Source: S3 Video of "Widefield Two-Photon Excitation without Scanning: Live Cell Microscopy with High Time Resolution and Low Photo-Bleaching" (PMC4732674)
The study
The authors set up a widefield two-photon microscope, in which a large stationary laser spot lights the whole field without scanning. They test it for fast live imaging and compare its photo-bleaching with single-photon widefield excitation.

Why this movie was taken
It is part of the test on live primary rat hippocampal neurone cultures (11–14 days in vitro, room temperature). Cells are loaded with Fluo-4 AM, a calcium indicator that is brighter when calcium rises, shown in grey. Left panel (A): before drugs. Right panel (B): the same region after adding NBQX (20 µM, AMPA receptor antagonist) and DL-AP5 (100 µM, NMDA receptor antagonist); the laser was blocked for 10 min between recordings. Circle 1 is a region of interest; the plot below each panel has an intensity axis marked 250 to 800. Excitation 780 nm, 10 frames per second; printed clock 0.10 to 59.90 s in each panel. Scale bar 15 µm.

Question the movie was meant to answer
How does calcium signal in neuronal cell bodies behave over a minute, and is it the same or different with the AMPA and NMDA receptor antagonists present?

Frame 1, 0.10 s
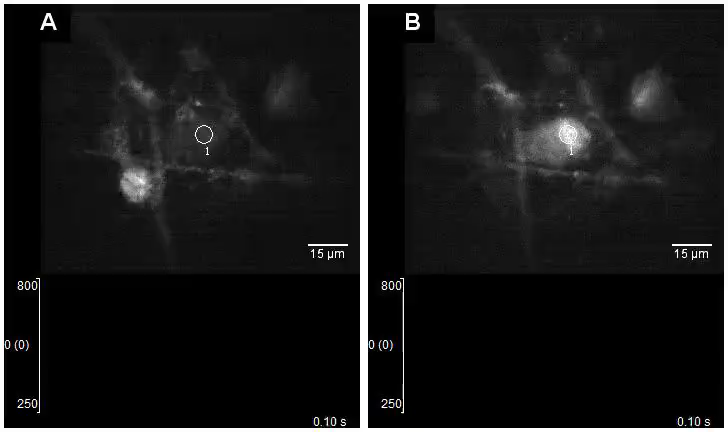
These hippocampal neurones have had about two weeks to wire themselves into a network, with cell bodies joined by crossing neurites. In such cultures, glutamate released at synapses opens AMPA receptors, and the depolarisation relieves the magnesium block of NMDA receptors. Calcium then enters through NMDA receptors and voltage-gated channels, with spikes driving much of the rise in the cell body. Pumps, exchangers and stores clear it over seconds. Fluo-4 reports the balance of entry and clearance, so NBQX with AP5 tests how much of the somatic signal depends on glutamatergic drive.

Before drugs, the neurone under circle 1 is at low Fluo-4 signal, its body barely outlined, consistent with resting calcium between events. A small rounded cell beside it is far brighter, either because its calcium is high or because it holds more dye; it may be unhealthy. With the antagonists present, the circled cell body starts bright and the rounded cell is no longer evident, perhaps detached during the solution change. The bright start does not yet mean that the blockers raised calcium: the cell could be mid-transient, have a higher baseline, or lie differently in focus. The traces are still empty, so only the coming changes over time can separate these.

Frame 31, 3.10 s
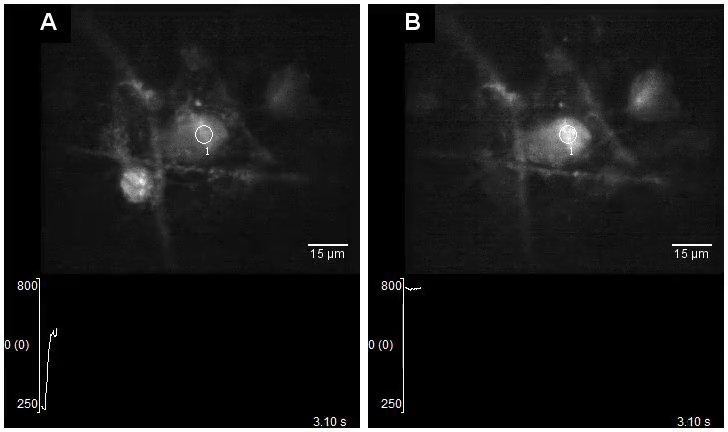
Before drugs, the circled neurone starts a large calcium rise: Fluo-4 stays near 265 for just under a second, then climbs steeply to about 570 by 2 s. The signal fills the whole cell body, while the rounded neighbour shows no matching rise, so this is not a field-wide change in illumination. A single action potential would load calcium within tens of milliseconds. A climb lasting about a second therefore suggests a burst of spikes, probably synaptically driven, with calcium entering faster than it is cleared; slow dye response or spread into the nucleus could also stretch it. The small dip near the top and the recovery of about 30 units, to just under 600, are probably another pulse of entry.

With the antagonists present, the same neurone holds steady near 760, wavering by only a few units. This weakens the idea that it began in mid-transient, since no decay follows. It favours a steady high signal, whose cause (calcium, dye or focus) remains open.

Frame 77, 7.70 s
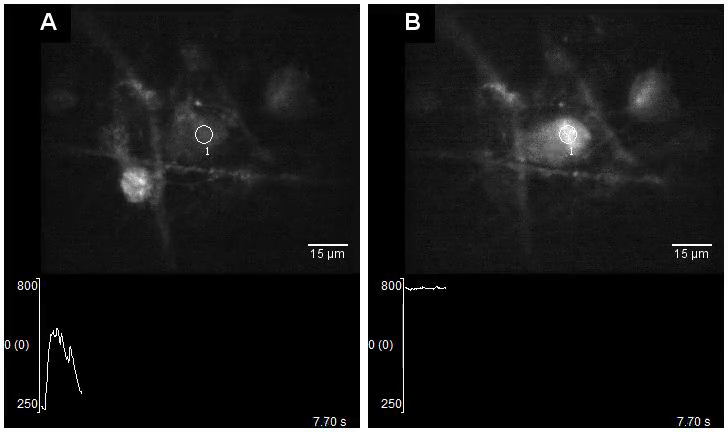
Before drugs, the circled neurone is now clearing its calcium load. Fluo-4 peaks near 600 at a little over 3 s, then falls to roughly 325 by 7.7 s, and the cell body fades back almost to its resting outline. Pumps and exchangers at the membrane, with uptake into stores and mitochondria, probably now outpace entry. The fall is interrupted, most clearly near 5.4 s, when the signal jumps by about 60 units within a few frames and then resumes falling. That fast rise and slower decay fits a brief new spike or short burst, and makes the earlier dip and recovery near the peak more likely to be real entry as well. The rounded neighbour stays bright throughout, so bleaching does not explain the fall.

With the antagonists present, the same cell body stays flat near 760, with no rise or decay. This fits loss of glutamate-driven activity, but a few seconds could be a quiet spell, and Fluo-4 already near calcium saturation would hide further rises.

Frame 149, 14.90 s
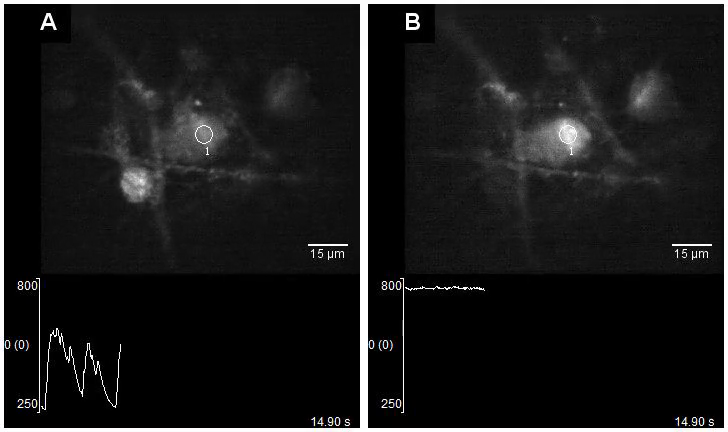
The neurone before drugs is now firing repeated calcium transients, loading and clearing its cell body in turn. A second rise starts just before 8 s and takes Fluo-4 from about 315 to near 535 in roughly a second. Decay follows, broken by a smaller re-entry of calcium near 10.5 s, and Fluo-4 then returns close to its resting level by 14 s. A third steep climb has begun, brightening the whole cell body again. The three onsets lie about 6 to 7 s apart. That spacing fits recurrent bursts, such as cultured networks often generate through recurrent excitation followed by recovery, though intrinsic pacemaking is possible and no neighbouring cell body visibly joins in. The second rise began before clearance was complete, so resting calcium is not required to restart it.

With the antagonists present, the same neurone stays near 760, flat for a span covering three onsets before drugs. A chance quiet spell is now less likely, which favours dependence on glutamate receptors, but dye saturation could still mask events.

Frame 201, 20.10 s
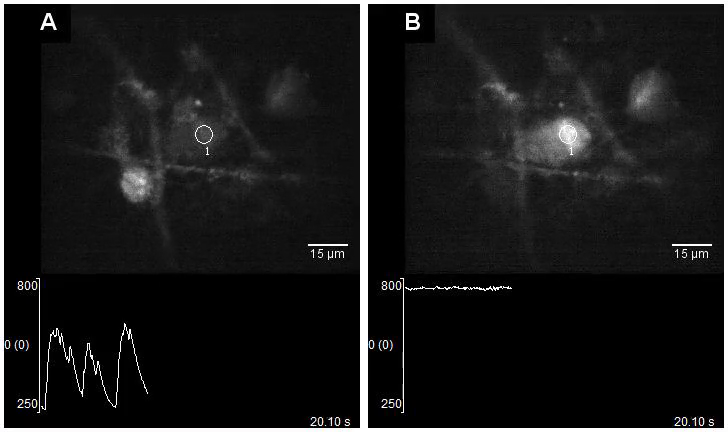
The neurone before drugs completes its third calcium load and is again clearing it. Fluo-4 rises from about 270 to about 615 by 16 s, dips, partly recovers near 17 s as entry briefly resumes, then falls smoothly to about 330 by 20 s. The last fall has no visible interruption, so it shows clearance more cleanly than before: signal above rest roughly halves every 1.5 s, plausibly slowed by room temperature and dye buffering. This peak matches the first and exceeds the second, which began before clearance was complete. Perhaps a fuller recovery of synaptic vesicles or excitability allows a stronger burst, though three events cannot establish that.

A diagonal neurite beside the cell body brightens as the soma fades. Its stretch beside the soma leads, near 17 to 18 s, and the far stretch, some 20 µm on, follows near 20 s. This order suggests a slow calcium rise spreading along a process, perhaps of another cell; a focus shift should brighten it all at once, though gradual tilt could mimic spread.

With the antagonists present, the same neurone remains flat near 760, extending the silence to 20 s; dye saturation is still not excluded.

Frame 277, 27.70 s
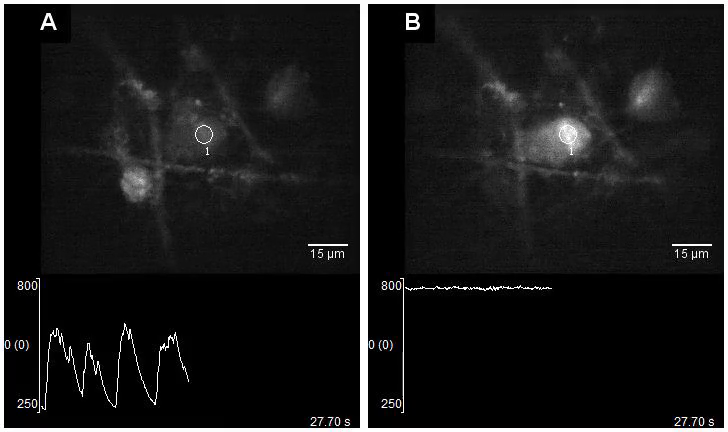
Before drugs, the neurone loads calcium a fourth time, but in steps rather than one surge. Fluo-4 falls to about 285 by 21.4 s, jumps to roughly 525 within about a second, and hovers there with small jagged rises. It steps up again near 24 s, reaches about 580 by 25 s, and drops to near 375 by 27.7 s with a brief hitch. The cell body stays bright for some 3 s, so repeated entry must have offset clearance. Probably the burst began weaker but kept firing, through continuing synaptic input or prolonged depolarisation. NMDA receptors, which close slowly, could sustain such firing.

The onset comes about 7 s after the last, so the rhythm holds while burst shape varies. Calcium had nearly recovered, yet this peak is lower than the third, which weakens my suggestion that recovery alone sets burst strength.

The diagonal neurite stays bright as the soma loads again, so it is not simply the soma's opposite. The rounded neighbour has begun to fade, keeping about three quarters of its first signal.

With the antagonists present, the same neurone stays flat near 760 through this fourth cycle.

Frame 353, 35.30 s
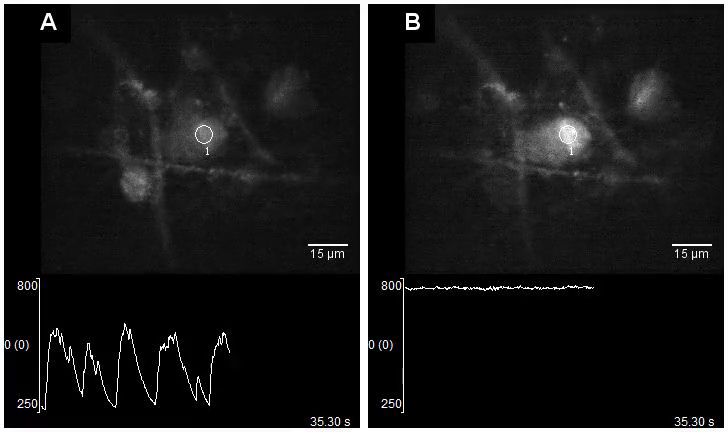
Before drugs, the neurone breaks its rhythm: a weak event comes first, and a full calcium load follows about 2.5 s later. Fluo-4 falls to about 290 by 29 s, jumps by roughly 100 units in under half a second, then decays to about 275 by 31.7 s. The weak event comes near the time a new cycle was due, so it may be a burst that failed to recruit enough of the network, leaving this cell with only a few spikes.

Its fast rise shows that the dye in this cell body can respond within half a second, which strengthens the view that the slower large climbs reflect continued calcium entry. The fifth large load reaches about 500 in a second, climbs more slowly and jaggedly to about 575 by 34.4 s, then begins to clear. The gap between large onsets is now about 10 s, so the rhythm is looser than I suggested.

The rounded neighbour fades faster now, to about half its first signal, with no link to the circled cell's loads; it may be losing dye or calcium.

With the antagonists present, the same neurone remains flat near 760, showing neither large nor small events.

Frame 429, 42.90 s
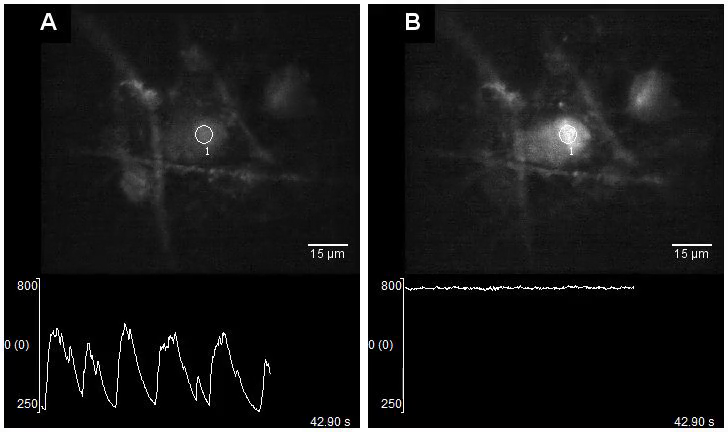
Before drugs, the neurone clears its fifth calcium load almost completely, then starts a sixth, weaker one. Fluo-4 falls to about 255 by 41 s, interrupted near 36.7 s by a small hitch that probably marks a few extra spikes. It then jumps to about 465 within a second and is already falling by 42.9 s. This onset comes about 9.5 s after the last. The smaller load follows one of the deepest recoveries so far, further weakening the idea that recovery alone sets burst strength; variable recruitment of network inputs is more plausible.

The rounded neighbour continues its fade to about 30% of its first signal, and the granular tuft of processes touching it fades in step, while the longer crossing neurites hold and the circled neurone's trough stays near its starting level. General bleaching is therefore unlikely; the shared time course suggests one cell and its processes losing dye or calcium, though leaving focus is not excluded. Its absence with antagonists need not mean detachment, as I suggested.

With the antagonists present, the circled neurone remains flat near 760.

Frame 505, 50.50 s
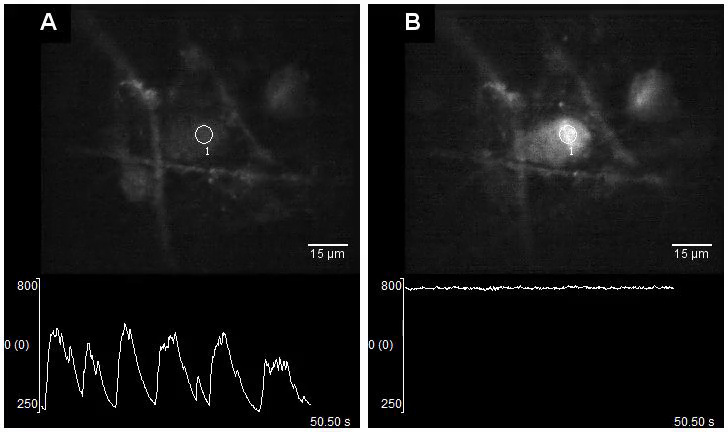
Before drugs, the neurone prolongs its sixth calcium load into a plateau, holding entry and clearance near balance for about 4 s. The decline I read at 42.9 s was only the first dip: Fluo-4 sags to about 415, recovers by 44 s, then makes about four teeth between roughly 425 and 465, some 0.5 to 0.8 s apart, while the cell body stays moderately bright. At the clearance rate seen earlier, the cell would lose up to about 50 units between teeth, so each pulse of entry roughly replaces what was removed. The pulses are probably brief spike clusters driven by a reverberating network, though the cell's own excitability could pace them.

Entry then stops winning: Fluo-4 falls from about 46 s to near 280 by 50.5 s, with one small late bump near 49 s. This supports variable burst patterning over recovery alone setting the load.

With the antagonists present, the same neurone remains flat near 760, with neither a plateau nor small pulses.

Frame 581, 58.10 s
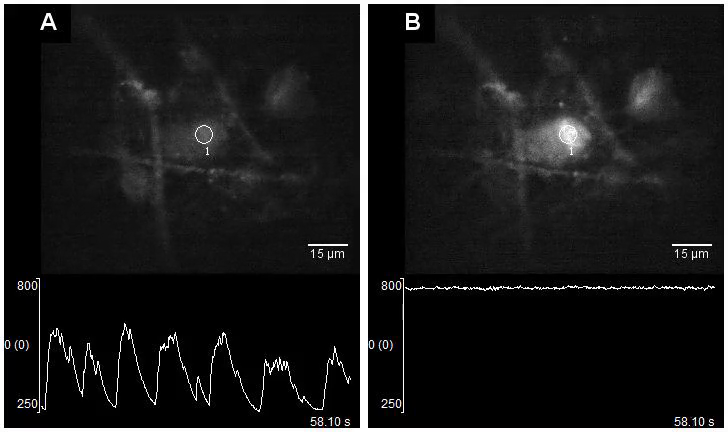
Before drugs, the neurone rests for longer than in any earlier cycle, then loads calcium a seventh time. Fluo-4 settles near 260 and stays flat for about a second, so calcium has recovered well before the next burst begins. Timing is therefore probably set elsewhere, perhaps by slow synaptic or network recovery. From about 53 s, Fluo-4 climbs in two stages, pausing near 54.5 s before reaching about 510 by 55 s. It then falls to about 370 by 57.5 s, with brief re-entry near 56 s and again just before 58 s. Large onsets were first 6 to 7 s apart and are now nearly 12 s apart, which could reflect network run-down, light stress or chance.

With the antagonists present, the same neurone stays flat near 760 for 58 s, about five times the longest gap between large onsets before drugs. A chance quiet spell is now very unlikely, and the loss of loads fits dependence on AMPA and NMDA receptors. However, Fluo-4 sits above every earlier peak, so dye saturation or an unhealthy, calcium-loaded cell remains possible; no washout is shown.

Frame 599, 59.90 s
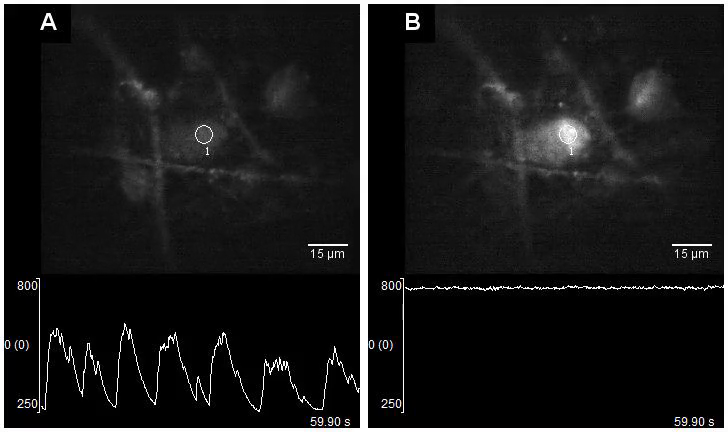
Before drugs, the neurone ends the minute still clearing its seventh calcium load. Fluo-4 rises briefly to about 400 near 58.3 s, falls to about 335 by 59.4 s, and ends near 340 after another small bump; no new large load begins. Between these bumps signal above rest drops at least as fast as in the clean third decay, so clearance is intact and short pulses of entry, probably a few spikes each, slow the overall fall. Across the minute, this cell body made seven large loads and one weak event, and its troughs kept returning near the starting level.

With the antagonists present, the same neurone stays flat near 760 to the end. The fluctuations are gone, as expected if glutamate receptors drive the bursts. Yet a merely silenced cell should settle near its earlier trough of about 260, and this one sits almost three times higher, more still once background is discounted. An oval cell body about 24 µm away is also roughly twice as bright as before drugs, while the two sharpest neurites match in place and brightness. A large focus change is therefore unlikely, and cell bodies may share a change in calcium or dye. Blocked synaptic drive fits, but saturation or sustained calcium overload remain possible. A recording after washout, or a depolarising challenge, would help separate these.

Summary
These hippocampal neurones, two weeks in culture, form a connected network. Glutamate acting on AMPA and NMDA receptors can drive spike bursts, and calcium then enters the cell body faster than pumps, exchangers and stores remove it. Before drugs, the circled neurone made seven large calcium loads, with onsets near 1, 8, 14, 21, 32, 41 and 53 s, and one weak event near 29 s. Each large load climbed over roughly one to two seconds or more and cleared over several, often with brief re-entry. Burst shape varied: the third load (peak about 615 at 16 s) cleared smoothly, whereas the sixth held a jagged plateau from about 42 to 46 s. Intervals lengthened from 6–7 to about 12 s. Troughs kept returning near 260, so the cell could still restore low calcium. A diagonal neurite brightened from about 15 to 22 s and stayed bright, and the rounded neighbour faded from about 15 s onward. With NBQX and AP5, the circled cell body held Fluo-4 flat near 760 for the full minute, with no visible loads or clearance.

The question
The movie answers this partly. Somatic calcium clearly behaves differently in the two recordings: repeated transients before drugs (14.90, 27.70 and 50.50 s, with the full trace at 59.90 s), and none detected with the antagonists at the same times. This fits bursts that need glutamate receptors; in cultured hippocampal neurones made hyperactive by zero magnesium, an AMPA blocker with an NMDA blocker also abolished the extra firing (PMC8167095). The cause here is not settled, because the cell body is already bright at 0.10 s with drugs and stays above every earlier peak. A merely silenced neurone should rest near its trough. Dye saturation or sustained calcium overload could hide or replace the fluctuations. A large focus change is less likely, since sharp neurites match between recordings. It is one cell, without washout or a vehicle control.

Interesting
1. The circled neurone's signal with the antagonists is nearly three times its earlier trough, and more above background. An oval cell body about 24 µm away is also roughly twice as bright, while the sharpest neurites hold, so the rise is not confined to the circled cell. Cell bodies may gain calcium or free dye between recordings. In the paper's bleaching movie, whose caption mentions no drugs, cells under two-photon light also brighten by about half over five minutes, so time or light alone might contribute. I am confident of the rise, not its cause. Test with a vehicle-only control given the same light dose, a ratiometric dye, and a depolarising challenge.

2. The sixth load's plateau carries about four close pulses, 0.5–0.8 s apart. They could be spike clusters from a reverberating network or intrinsic firing. In human stem-cell-derived networks and models, NMDA currents and asynchronous release can support such fragmented bursts (PMC11589196). My confidence is moderate for the pulses and low for their source. Test with patch recording during imaging, and with AP5 alone.

3. The rounded neighbour loses nearly four fifths of its signal in a smooth slide, fastest near 35 s, and the tuft of processes touching it fades in step, while other neurites and the circled neurone's troughs hold. It may be a damaged cell leaking dye, though focus drift is possible. My confidence in the cause is low. Test with a membrane-integrity dye and z-stacks.

